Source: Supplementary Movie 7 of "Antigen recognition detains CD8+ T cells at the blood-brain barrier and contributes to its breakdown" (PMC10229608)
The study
The authors test whether brain endothelial cells present antigen on MHC class I to CD8+ T cells, and how this affects T cell behaviour at the blood-brain barrier, in cultured mouse brain endothelium and in living mice.

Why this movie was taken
It is the in vivo part. Two-photon intravital microscopy of the cervical spinal cord, day 7 after infection with ovalbumin-expressing LCMV. Left panel: wild-type (WT) mouse; right panel: ODC-OVA mouse, which expresses ovalbumin in oligodendrocytes. OT-I CD8+ T cells recognise an ovalbumin peptide. Red: tdTomato OT-I cells, transferred naïve 24 h before infection and activated in vivo. Green: OT-I cells activated in vitro, labelled with CMFDA and injected through a carotid catheter immediately before imaging. White: blood vessels, labelled with Alexa Fluor 633 anti-endoglin antibody. A pale circle marks one green cell in each panel at the start. Each panel has its own clock (h:min:s), running from 0 to 27 min 30 s on the right; the left panel is blank by the last frame. Scale bars 50 µm.

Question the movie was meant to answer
How do the green and red OT-I cells behave in and around the vessels over time, and does this differ between the two mice?

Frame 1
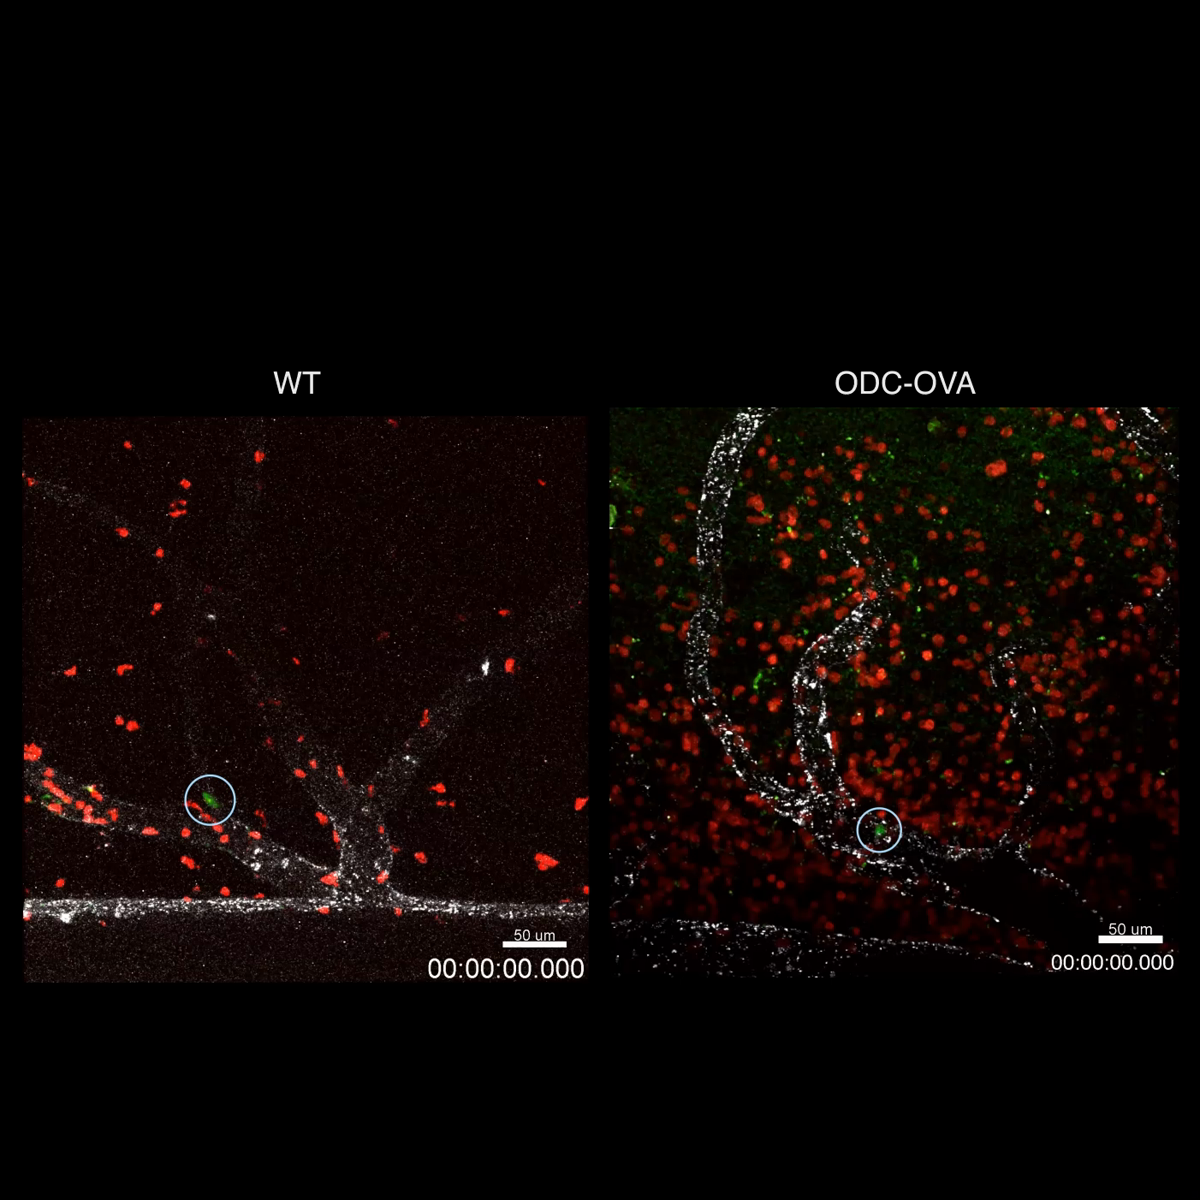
The system is the blood-brain barrier of spinal cord vessels, probably post-capillary venules and veins, where endothelium sealed by tight junctions decides which T cells stay and cross. Activated CD8+ T cells usually slow, arrest through integrins binding ICAM-1 and VCAM-1, crawl against the vessel wall, then detach or cross it. If endothelium displays ovalbumin peptide on MHC class I, OT-I receptors could add a stop signal; here that peptide could come from oligodendrocytes, while virus may supply ovalbumin in both mice.

The two OT-I populations report different stages: tdTomato cells have had a week to respond and migrate, whereas CMFDA cells have only just entered the blood. In the WT cord, tdTomato cells are sparse, many lining the endoglin-labelled venules, with others scattered outside. In the ODC-OVA cord, hundreds of mostly rounded tdTomato cells already crowd the tissue around the vessels, consistent with recruitment, retention or expansion where oligodendrocytes make their antigen. The circled CMFDA cell is elongated at a venule's edge in WT and compact at a vessel junction in ODC-OVA, both probably newly arrested. Fainter green-channel patches in the ODC-OVA tissue may be autofluorescence. One frame cannot show whether cells crawl, stay put or have crossed.

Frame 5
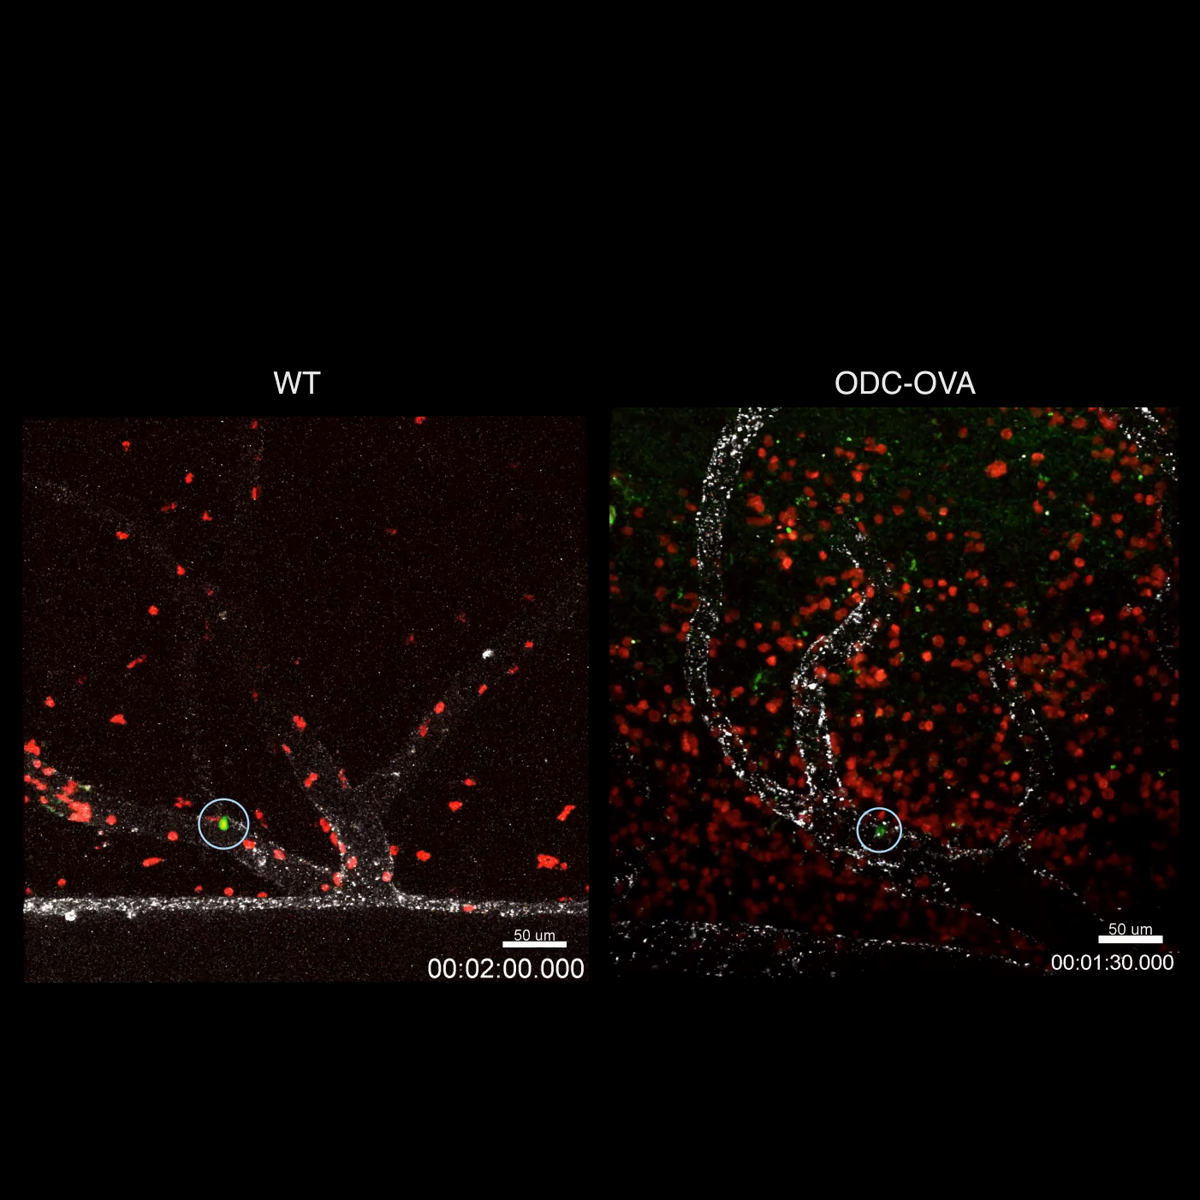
The WT endothelium holds OT-I cells without stopping them. The circled CMFDA cell travels about 20 µm in 2 min, from the venule's edge to within its endoglin-labelled outline, slowing in the last 30 s as it rounds up. At roughly 10 µm/min, far slower than flowing blood, this fits integrin-dependent crawling, so my "newly arrested" now holds poorly for this cell. Nearby tdTomato cells move along the same venule at similar speeds, two toward the vessel junction and one slowly the other way, so they are not simply being pushed by flow. Whether each is inside or just outside the wall is unresolved here.

In ODC-OVA, the CMFDA cell remains at its vessel junction through 90 s of its own clock, and most tdTomato cells also keep nearly the same arrangement. An antigen-driven stop signal, with T-cell-receptor signalling strengthening integrin adhesion, would explain this, but crowding or local adhesion differences could too, and one CMFDA cell per mouse over so short a time cannot decide.

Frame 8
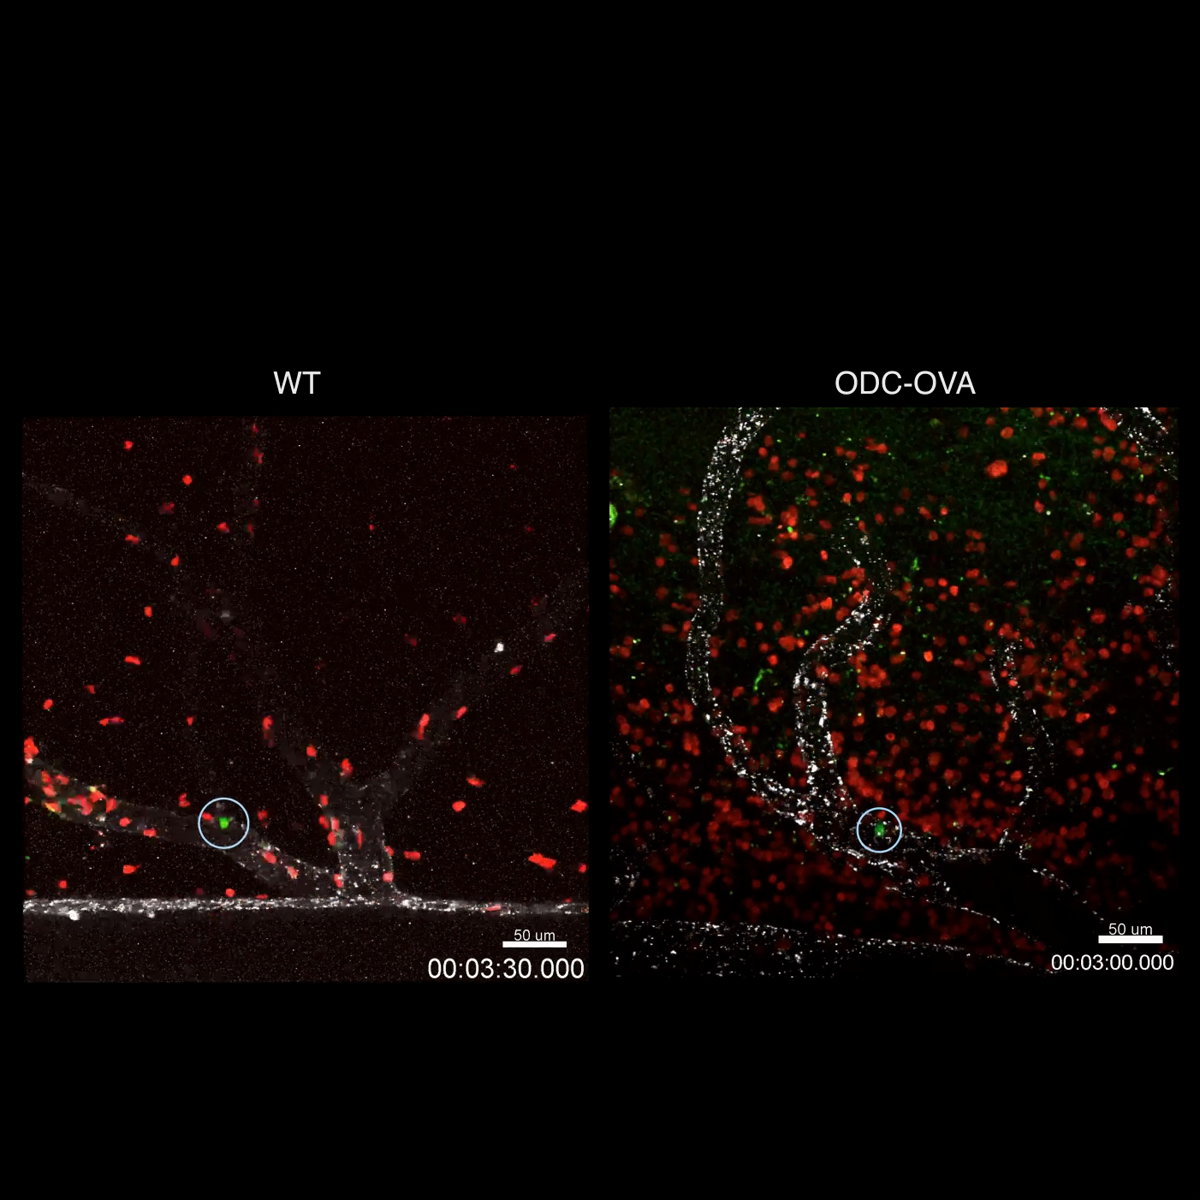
The WT CMFDA cell has now stopped. It stays compact at the same place in the venule through this 90 s, beside a tdTomato cell that also barely moves, so my earlier "holds without stopping" was too general. The local wall still allows crawling: two tdTomato cells just beyond it cover nearly 20 µm toward the vessel junction, while another crawls a similar distance the opposite way. Opposed movement along one venule again argues for active motility rather than drift or flow. The halt is probably specific to that cell or its patch of endothelium. A routine pause, stronger integrin binding, virus-derived ovalbumin peptide or early diapedesis could each explain it, and no crossing is visible.

In ODC-OVA, the CMFDA cell still holds its junction at 3 min, and most tdTomato cells, which lie in the tissue, keep their arrangement. A few do not: tdTomato cells shift roughly 10–20 µm around the bend of a narrow endoglin-labelled vessel. With both CMFDA cells stationary, the clearer contrast is now how few tdTomato cells move in ODC-OVA, consistent with antigen-driven arrest in the tissue, though crowding remains possible and at least some vessel-associated cells still crawl.

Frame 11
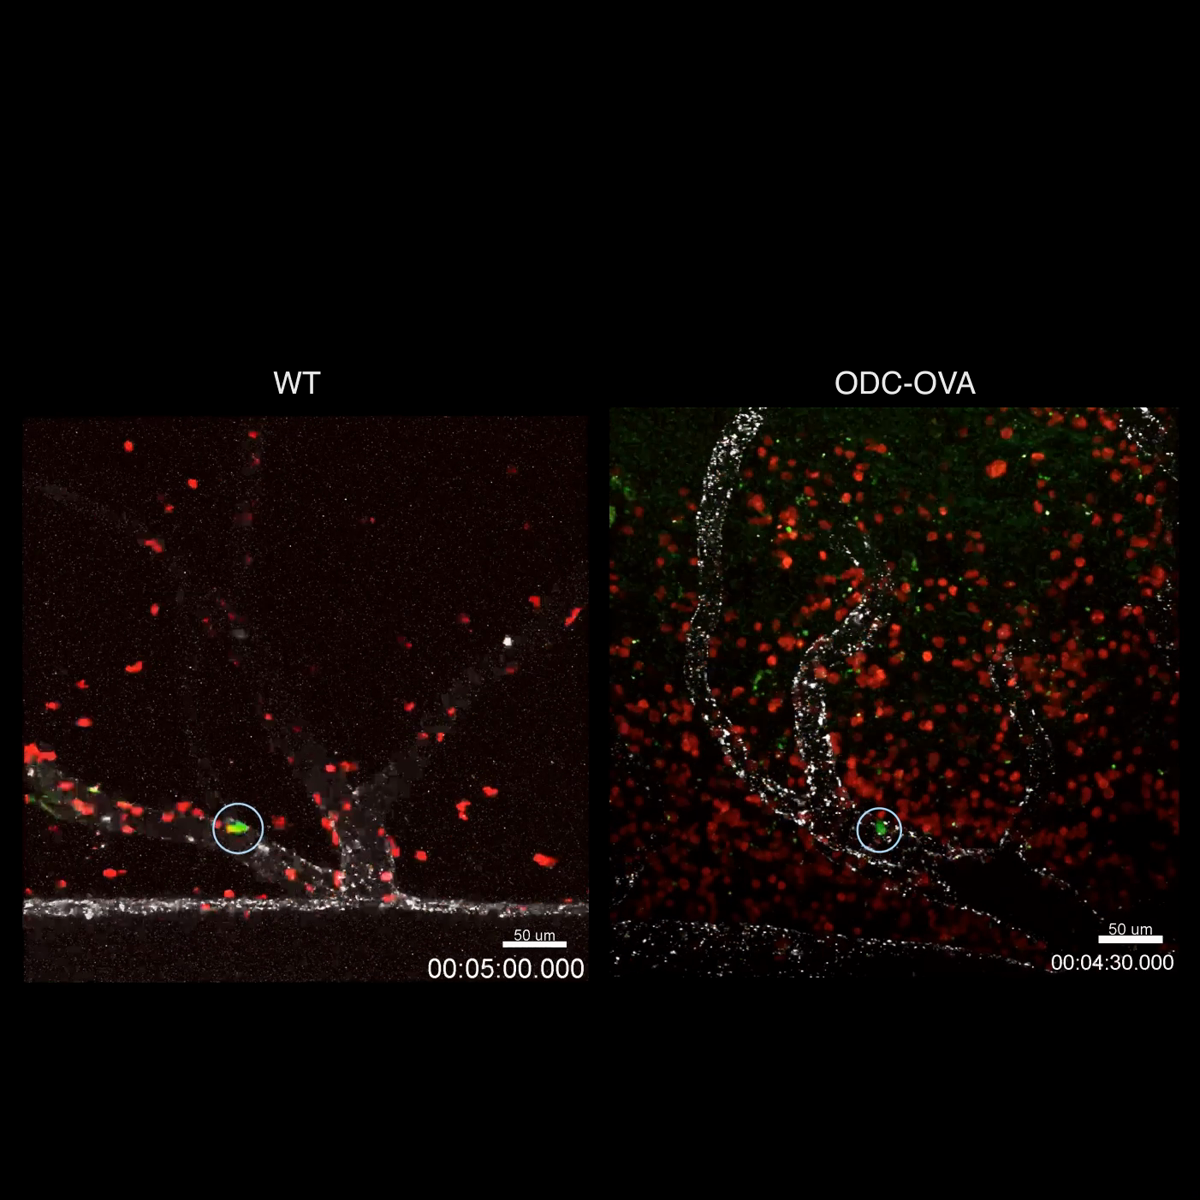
The WT CMFDA cell's halt was a pause. After about another minute near the same spot, it enlarges, elongates along the venule axis and, in the last 30 s, advances roughly 10 µm toward the vessel junction, part of which may be tissue drift. T cells typically resume crawling by repolarising actin at the front and releasing integrin bonds at the rear, which fits this shape change. A lasting arrest by virus-derived antigen now looks less likely for this cell. Its overlap with tdTomato signal probably means a neighbour beside, above or below it. Several tdTomato cells also spread out of the upstream cluster toward it, and those ahead continue toward the junction at about 10 µm/min, so this endothelium still permits crawling.

In ODC-OVA, the CMFDA cell remains compact at its junction through 4 min 30 s, outlasting the WT pause, while most tdTomato cells keep their places. That supports more stable arrest, although one tracked cell per mouse cannot establish antigen as the cause.

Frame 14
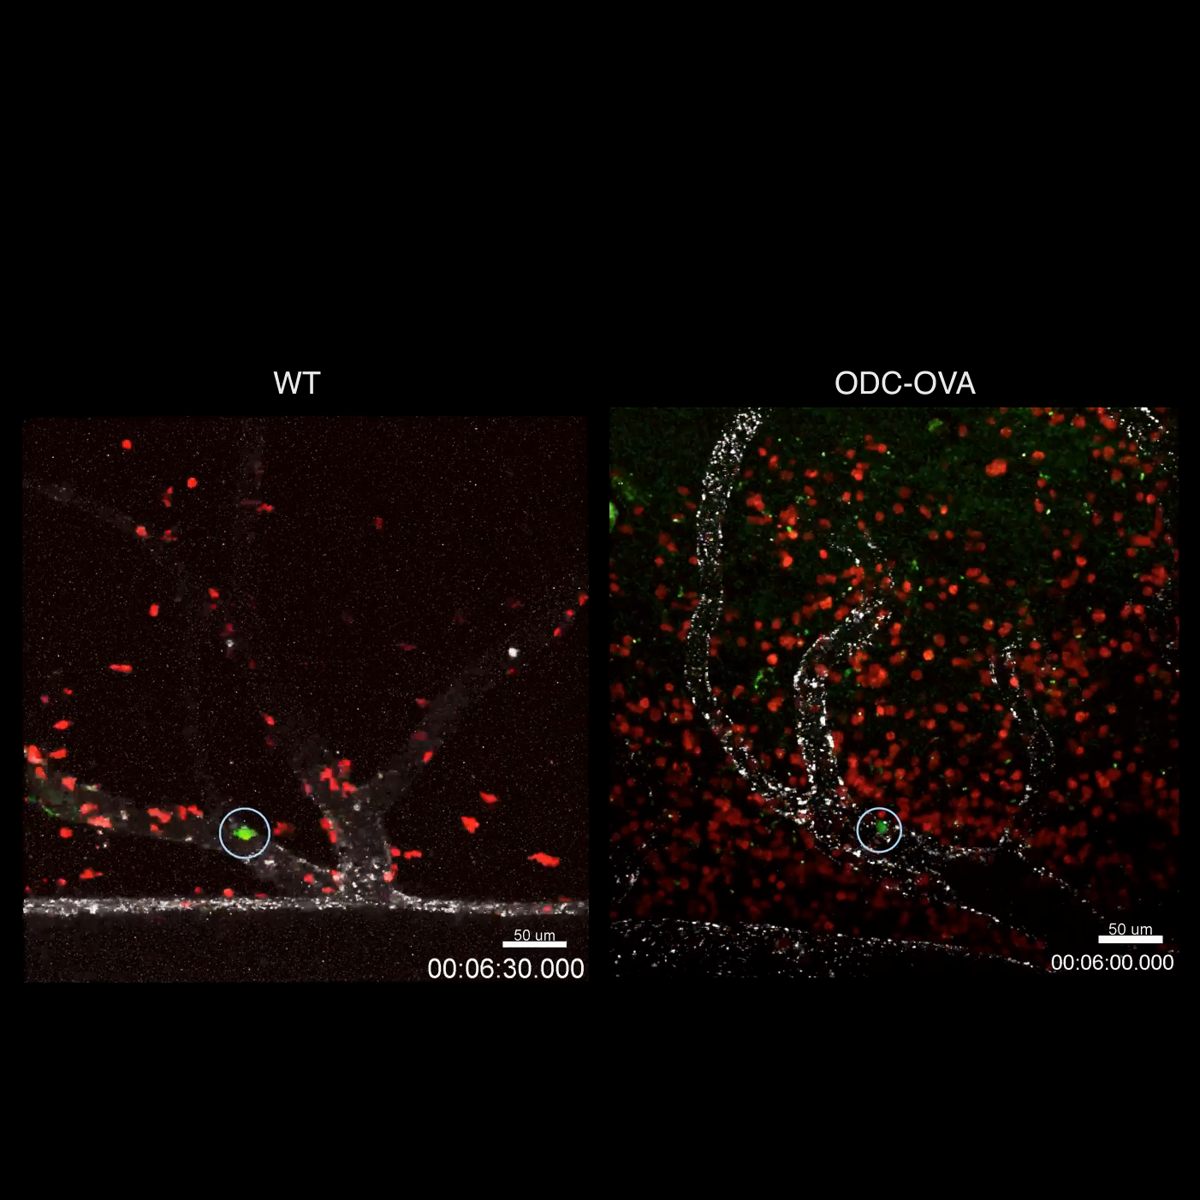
The WT CMFDA cell stays attached and slowly creeps, which looks more like a weakly adhesive crawl than a release. It rounds up by 5 min 30 s, then edges about 7 µm toward the vessel junction and spreads again along the venule by 6 min 30 s. That is roughly half its opening speed, with little net tissue drift. The overlapping tdTomato signal separates from it within 30 s, supporting a passing neighbour rather than one doubly labelled cell. Around it, tdTomato cells keep reshuffling: several near the junction shift about 10 µm up into the merging branch and gather there. Local chemokine or adhesion-molecule patches could produce such clustering, but so could chance encounters.

In ODC-OVA, the CMFDA cell still holds its junction at 6 min, and most tdTomato cells keep their places. One image, stamped 11:30 and out of sequence, also shows it there; if that clock is right, the arrest lasts much longer. The contrast strengthens, but its cause remains unresolved.

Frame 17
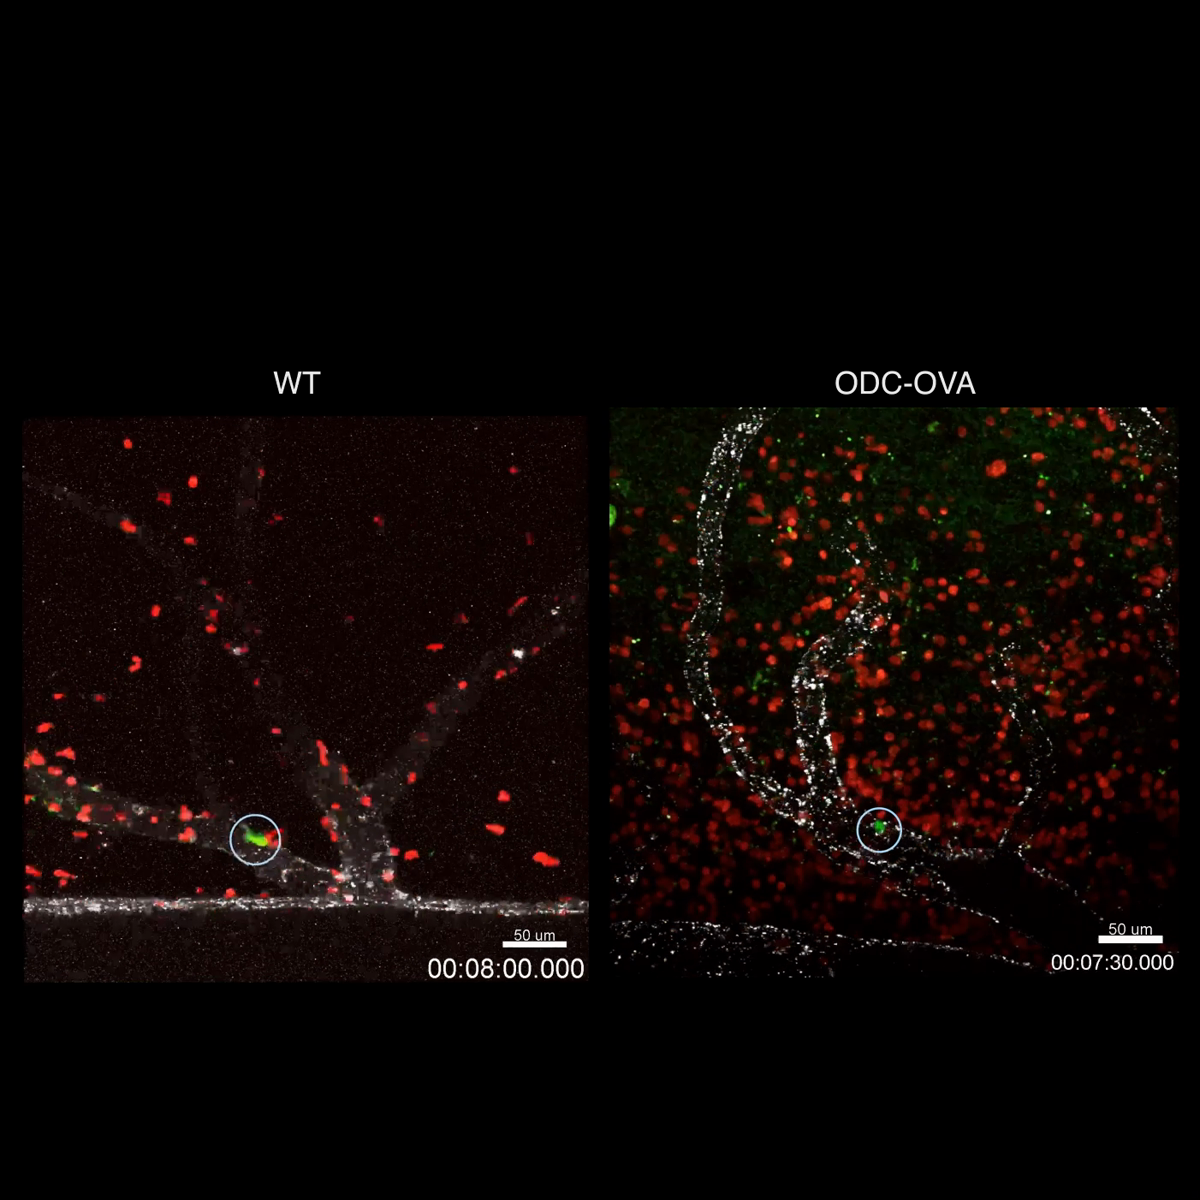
The WT endothelium still lets OT-I cells crawl and reverse direction. The CMFDA cell advances about 10 µm toward the vessel junction in three similar steps of 3–4 µm, rounding up at 7 min 30 s and then spreading along the vessel axis. Meanwhile the tdTomato cell ahead of it crawls back the other way until the two abut or overlap at 8 min. This could be a real contact or cells at different depths. Near the junction, the tdTomato group comes apart, and several cells now string out along the branch's edge. The gathering I noted earlier was therefore transient, which favours chance encounters or brief pauses over a strong, lasting chemokine or adhesion trap.

In ODC-OVA, the CMFDA cell remains compact at its junction through 7 min 30 s, and most tdTomato cells in the tissue keep their places. Vessel-associated cells are less fixed: two tdTomato cells along the wall of a vessel upstream of that junction creep up to about 10 µm toward it. Sustained T-cell-receptor and integrin engagement would fit the CMFDA cell's hold, but this wall evidently still lets other OT-I cells crawl, and the frames do not show which cell presents antigen.

